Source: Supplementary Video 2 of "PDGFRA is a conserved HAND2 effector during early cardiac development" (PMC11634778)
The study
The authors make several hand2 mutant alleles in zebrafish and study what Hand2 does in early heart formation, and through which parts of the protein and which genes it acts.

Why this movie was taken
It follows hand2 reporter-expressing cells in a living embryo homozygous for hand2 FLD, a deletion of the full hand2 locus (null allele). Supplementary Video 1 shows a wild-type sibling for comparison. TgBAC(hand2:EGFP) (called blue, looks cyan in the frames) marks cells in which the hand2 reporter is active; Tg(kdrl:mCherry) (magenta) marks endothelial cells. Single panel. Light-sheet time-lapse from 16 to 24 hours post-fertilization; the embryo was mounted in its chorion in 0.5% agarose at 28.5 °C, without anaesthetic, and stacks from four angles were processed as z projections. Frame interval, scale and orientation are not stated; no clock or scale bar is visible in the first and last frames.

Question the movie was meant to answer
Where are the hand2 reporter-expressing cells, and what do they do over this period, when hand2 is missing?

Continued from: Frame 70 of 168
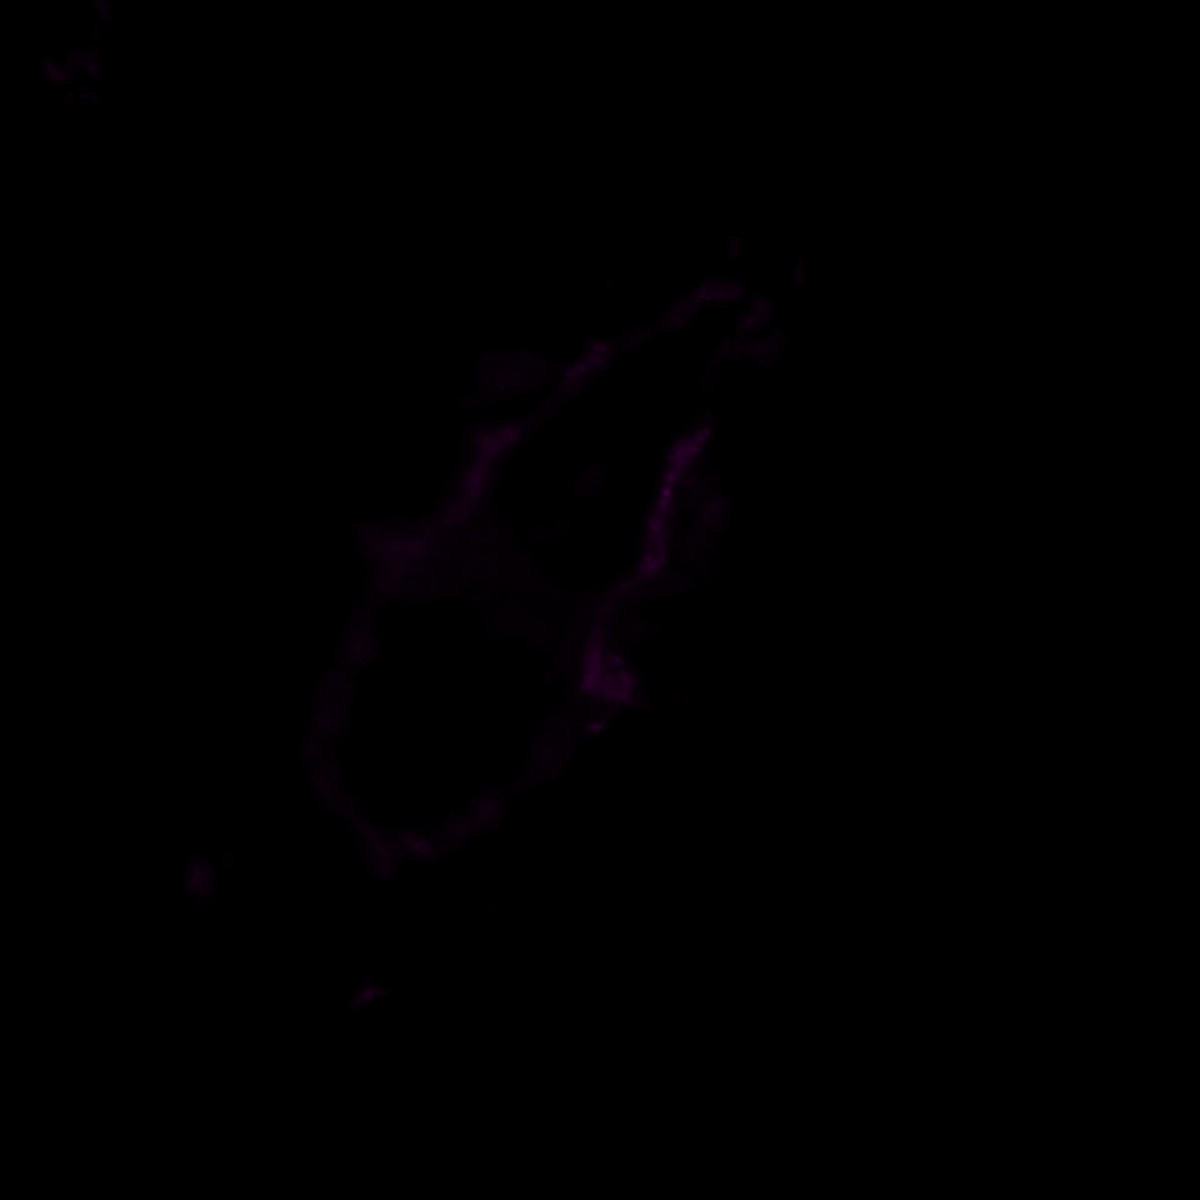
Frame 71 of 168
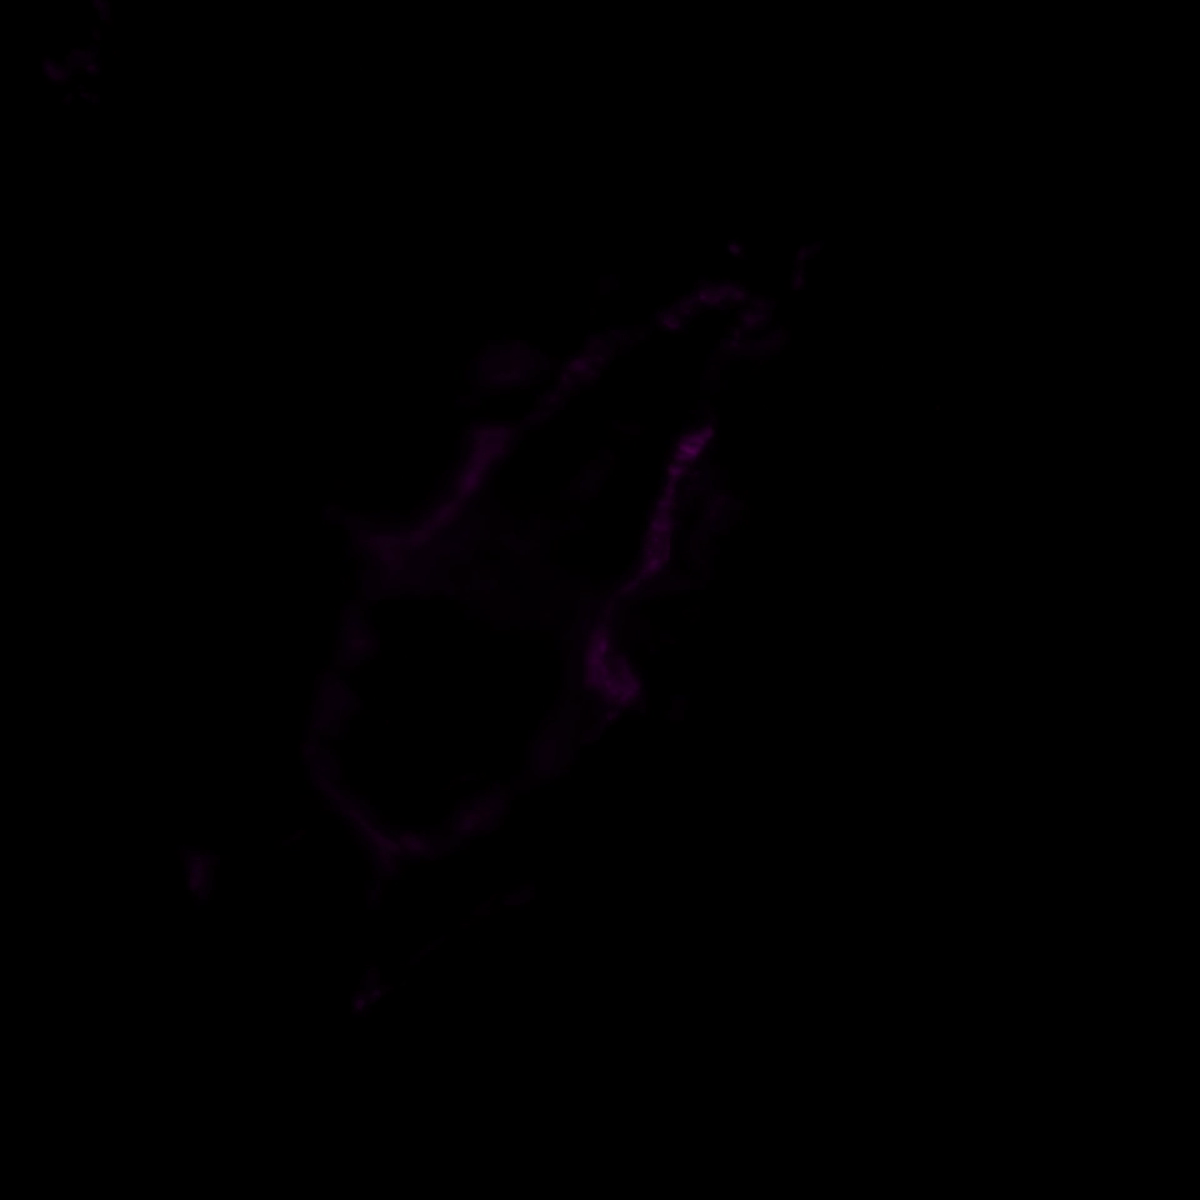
The angioblasts of the hand2-null embryo keep remodelling within about nine minutes, while the network's layout holds. At the bend of the brighter cord, a ragged cluster of endothelial cells draws together into a smooth hook continuous with the cord, probably as cells retract short protrusions and tighten contacts. In the opposite cord, cells near the bridge straighten into a slimmer, smoother strand. Changes this quick suggest cytoskeletal and adhesion dynamics rather than new transcription.

Between the cords, a small round kdrl-positive spot becomes a faint spindle, perhaps a cell polarising to migrate, although a neighbour coming into view could look the same. Outside the loop, an isolated spot gains a thin, broken line, possibly a process or a dim string of cells.

The dim bridge persists without clearly thickening, so it is not a passing flicker, but its endocardial identity remains unproven. The brighter cord still has a faint gap near one end of the loop.

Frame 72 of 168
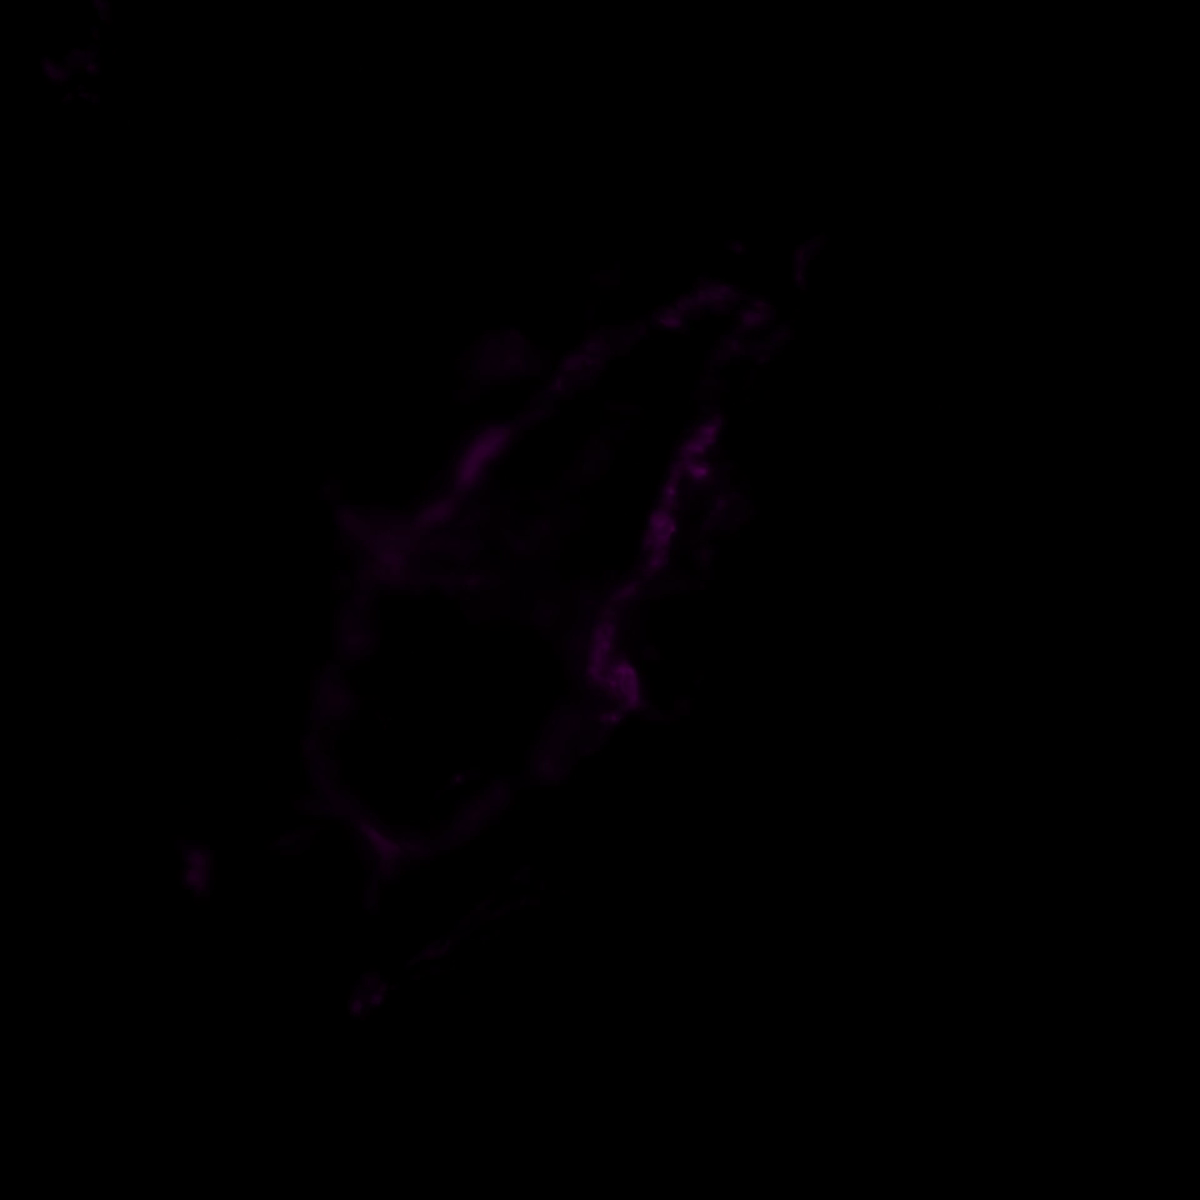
The angioblasts of the hand2-null embryo keep changing shape within about nine minutes while both cords hold their position, so the network remains motile without yet reorganising. In the brighter cord, the compact segment beside the remaining gap loosens into a fork with a short side spur, and the stretch below it becomes beaded. This could be a cell sending out a protrusion or two overlapping cells separating, but the gap is not bridged. The hook at the bend becomes a lumpier, folded knob, so its smoothness was short-lived and does not support the lasting tightening of contacts I suggested last time.

In the opposite cord, one kdrl-positive stretch narrows into a distinct spindle, as expected of an endothelial cell elongating along its neighbours. The corner where the dim bridge meets this cord extends a clearer point outward, probably a protrusion. The bridge itself stays faint and patchy, giving no evidence of endocardial cells accumulating at the midline.

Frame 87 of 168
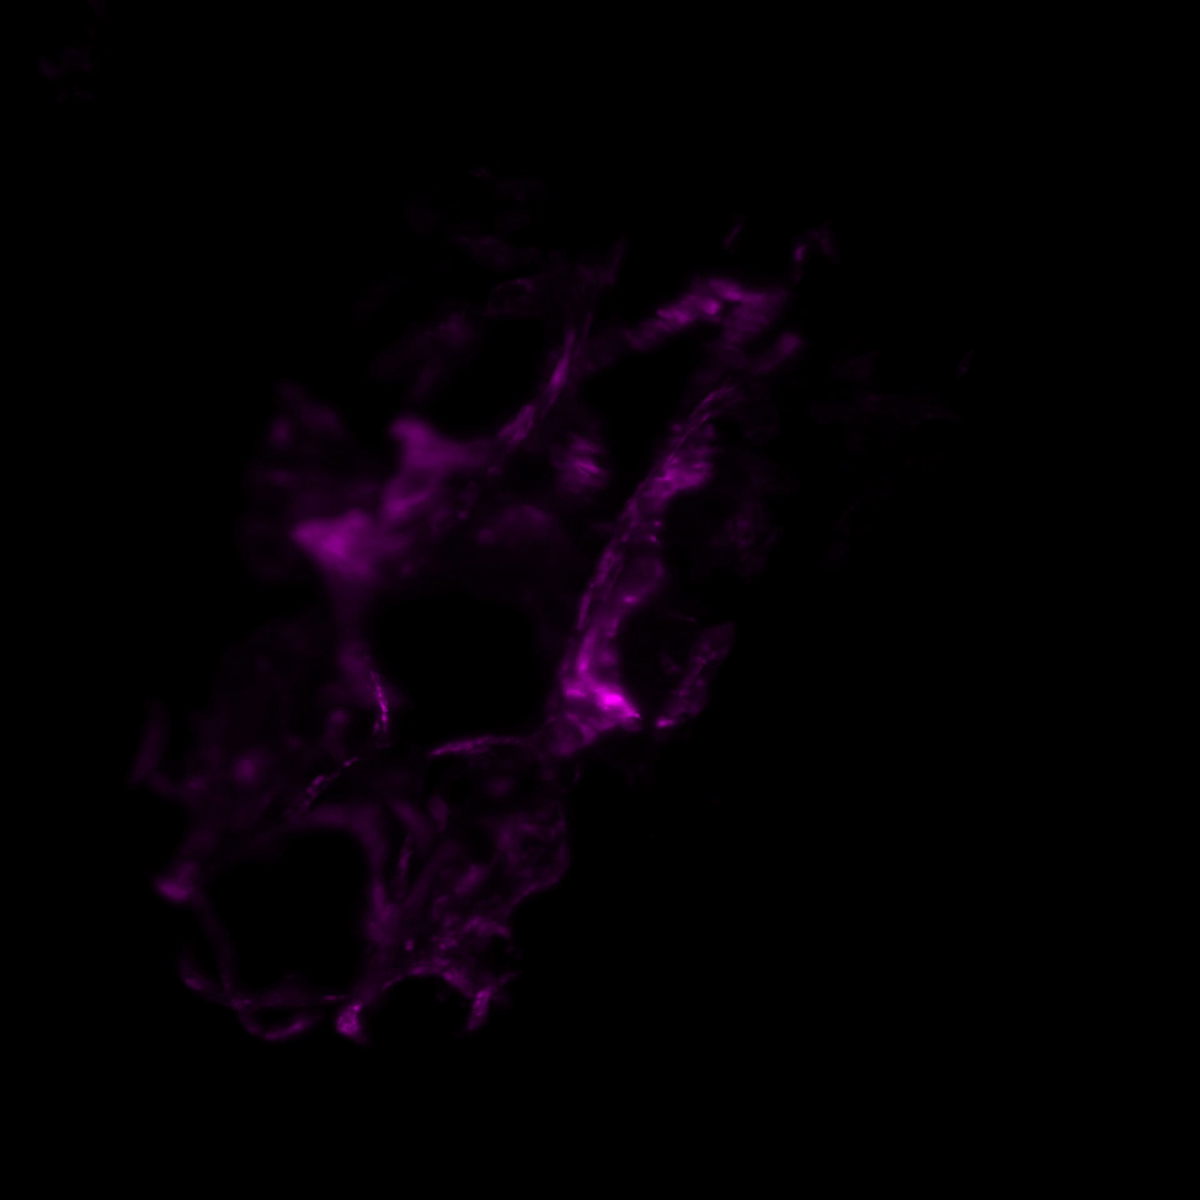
The endothelium of the hand2-null embryo expands from two cords into a branched head network over about two hours (to roughly 20.4 hpf), so vascular growth continues without Hand2. The isolated kdrl-positive spots beyond the loop become nodes of a new ring and adjoining mesh, probably through angioblast migration and sprouting. The ring may encircle the developing eye, but anatomy here is a guess. Rising mCherry, steepest in the second half, also reveals faint cells.

The brighter cord thickens as endothelial cells add to or spread along it. A curved endothelial strand appears beside its hook, still separated from it by a gap, so it is more likely neighbouring cells than an outgrowth. The opposite cord forms broad masses near the bridge, while its far stretch thins and swings away from the end cap, opening the loop there. Fine stripes are probably imaging artifacts.

The bridge remains faint with only scattered patches. In the wild-type sibling at this age a bright kdrl-positive band lies across the midline, overlapping the fused reporter cells. No comparable cluster forms here, so midline assembly of endocardial precursors looks disturbed, though kdrl cannot identify endocardium.

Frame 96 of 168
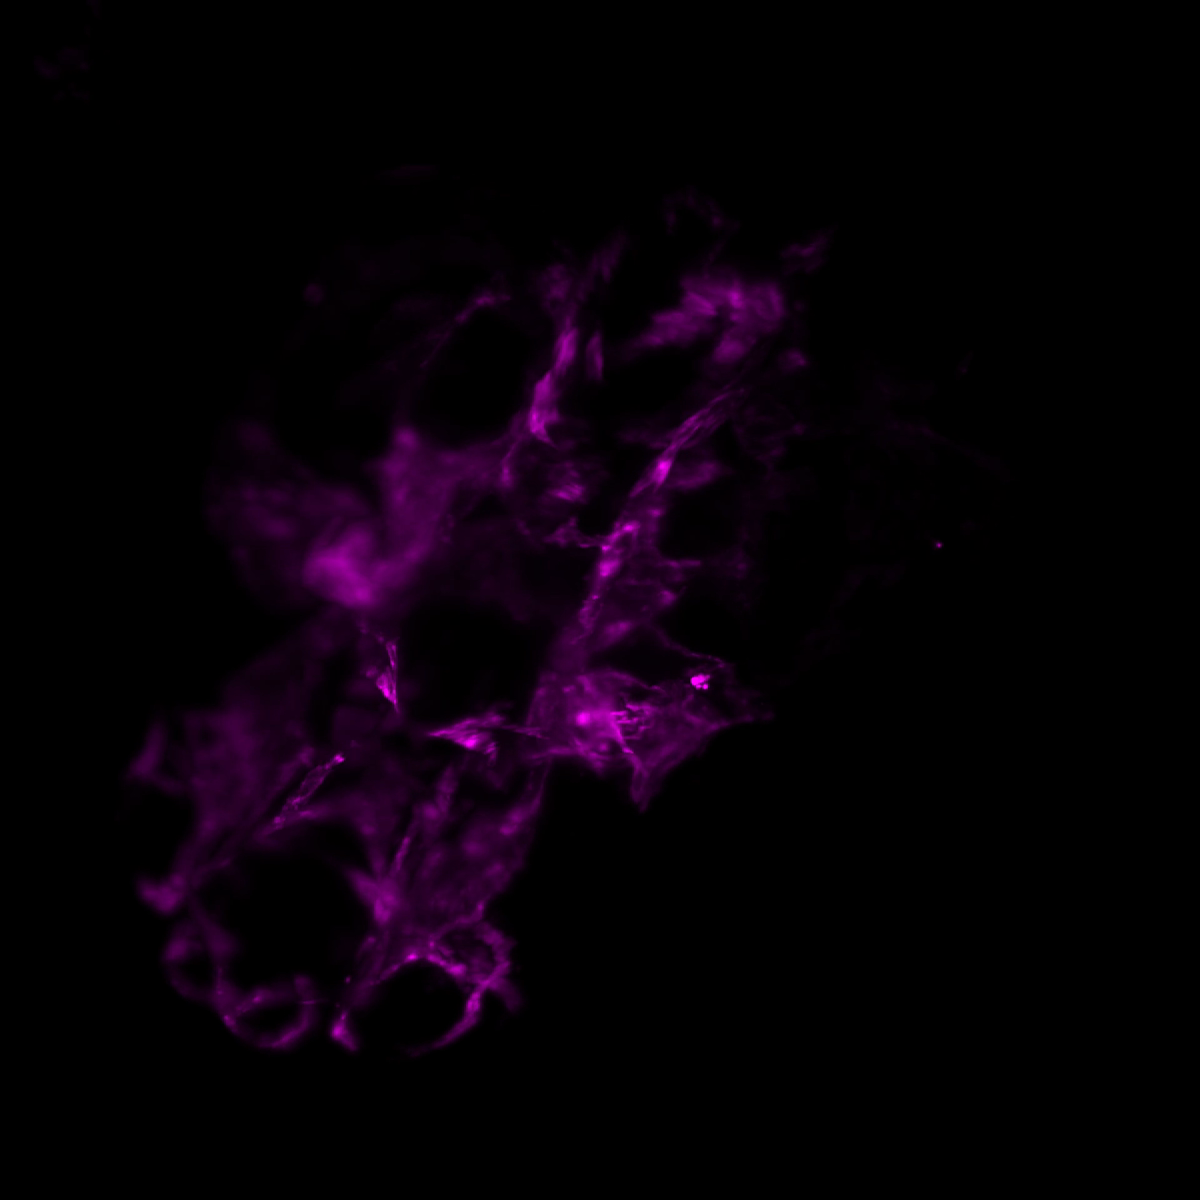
The endothelium of the hand2-null embryo shifts from extending strands to joining them into webs over about 80 minutes (to roughly 21.7 hpf). The brighter cord and the curved strand beside its hook merge early into a fan-shaped web, whose corners then extend outward. Short spurs also sprout from the cord's outer side, so endothelial cells probably spread and form contacts by active protrusion. Small round kdrl-positive bodies first appear at the fan and beyond it, and change place between frames.

At the head end of the former loop, a slender spindle becomes a brighter, multi-fibred wedge facing a thickening strand of the opposite cord, but the gap between them remains. In the head mesh, an open arch nearly closes into a loop.

Between the cords, fine strands now reach a small kdrl-positive patch, perhaps endocardial precursors. No large midline cluster forms, so midline assembly looks limited even though angioblast motility persists.

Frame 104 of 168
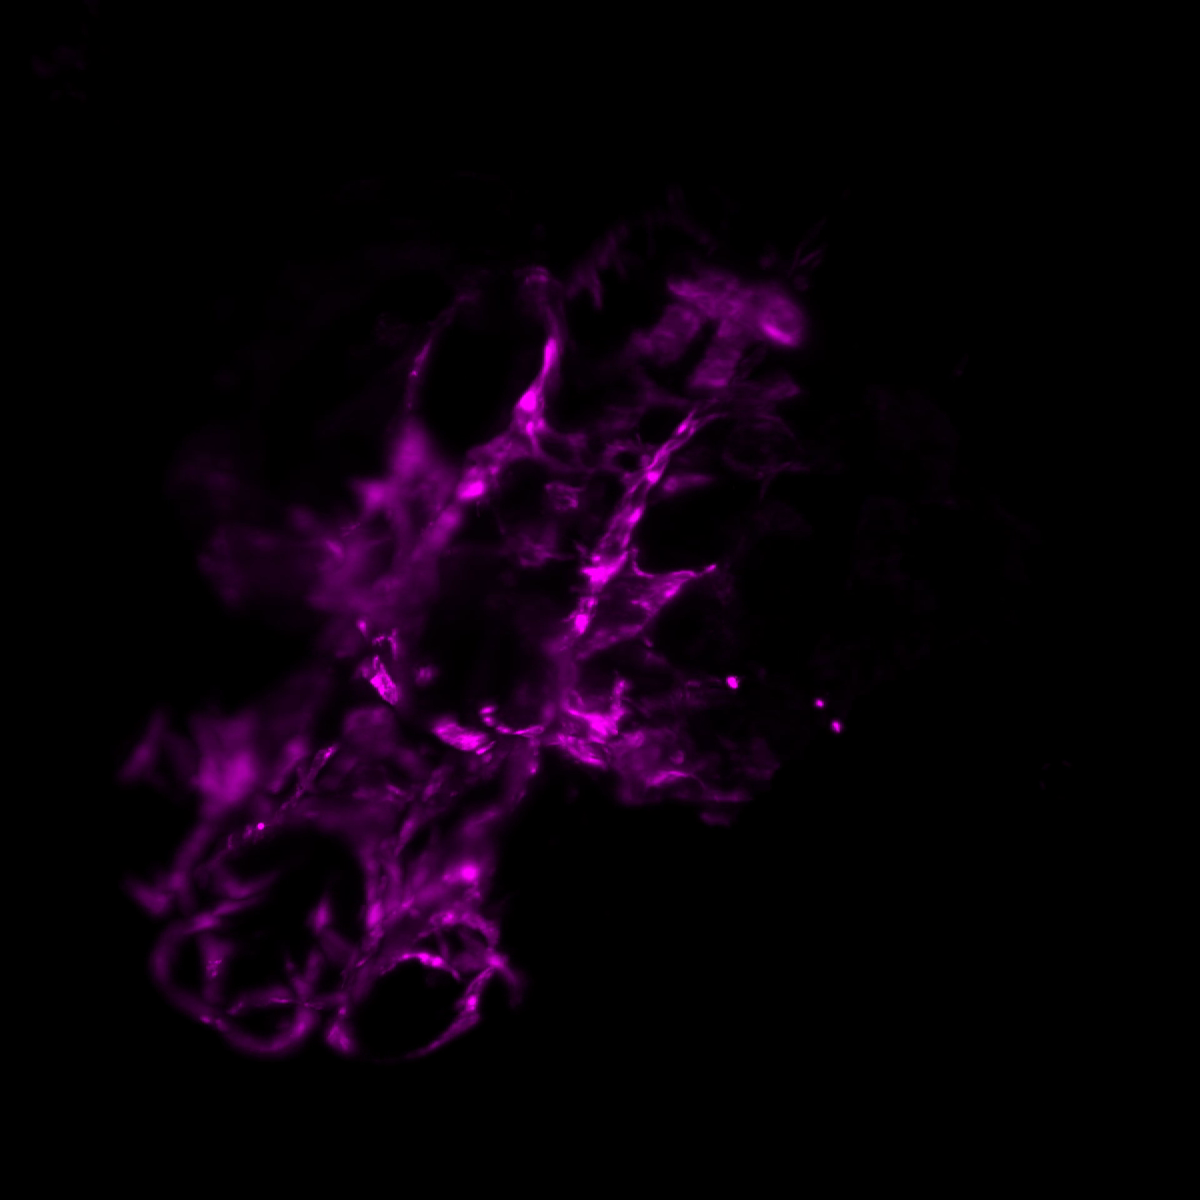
The endothelium of the hand2-null embryo refines its webs into narrower, brighter strands over about 70 minutes (to roughly 22.8 hpf), as expected of cells elongating and tightening contacts during early vessel assembly. In the opposite cord, the broad mass gives way to a beaded strand that joins the spindle further along, bridging a former break. The brighter cord's fan splits: a pointed triangular sheet advances outward from its side, while the web at the hook becomes ragged. In the head mesh, arcs join into a larger ring crossed by struts, consistent with sprouts anastomosing.

At the loop's far end, the wedge instead compacts into a body trailing a thin, kinked process, and the gap persists. Between the cords, a fine loop appears and then breaks into patches, so midline contacts seem unstable and still build no endocardial cluster.

Beyond the fan, separate round kdrl-positive spots shift and increase in number within minutes. They are perhaps early myeloid cells carrying mCherry, or shed endothelial fragments.

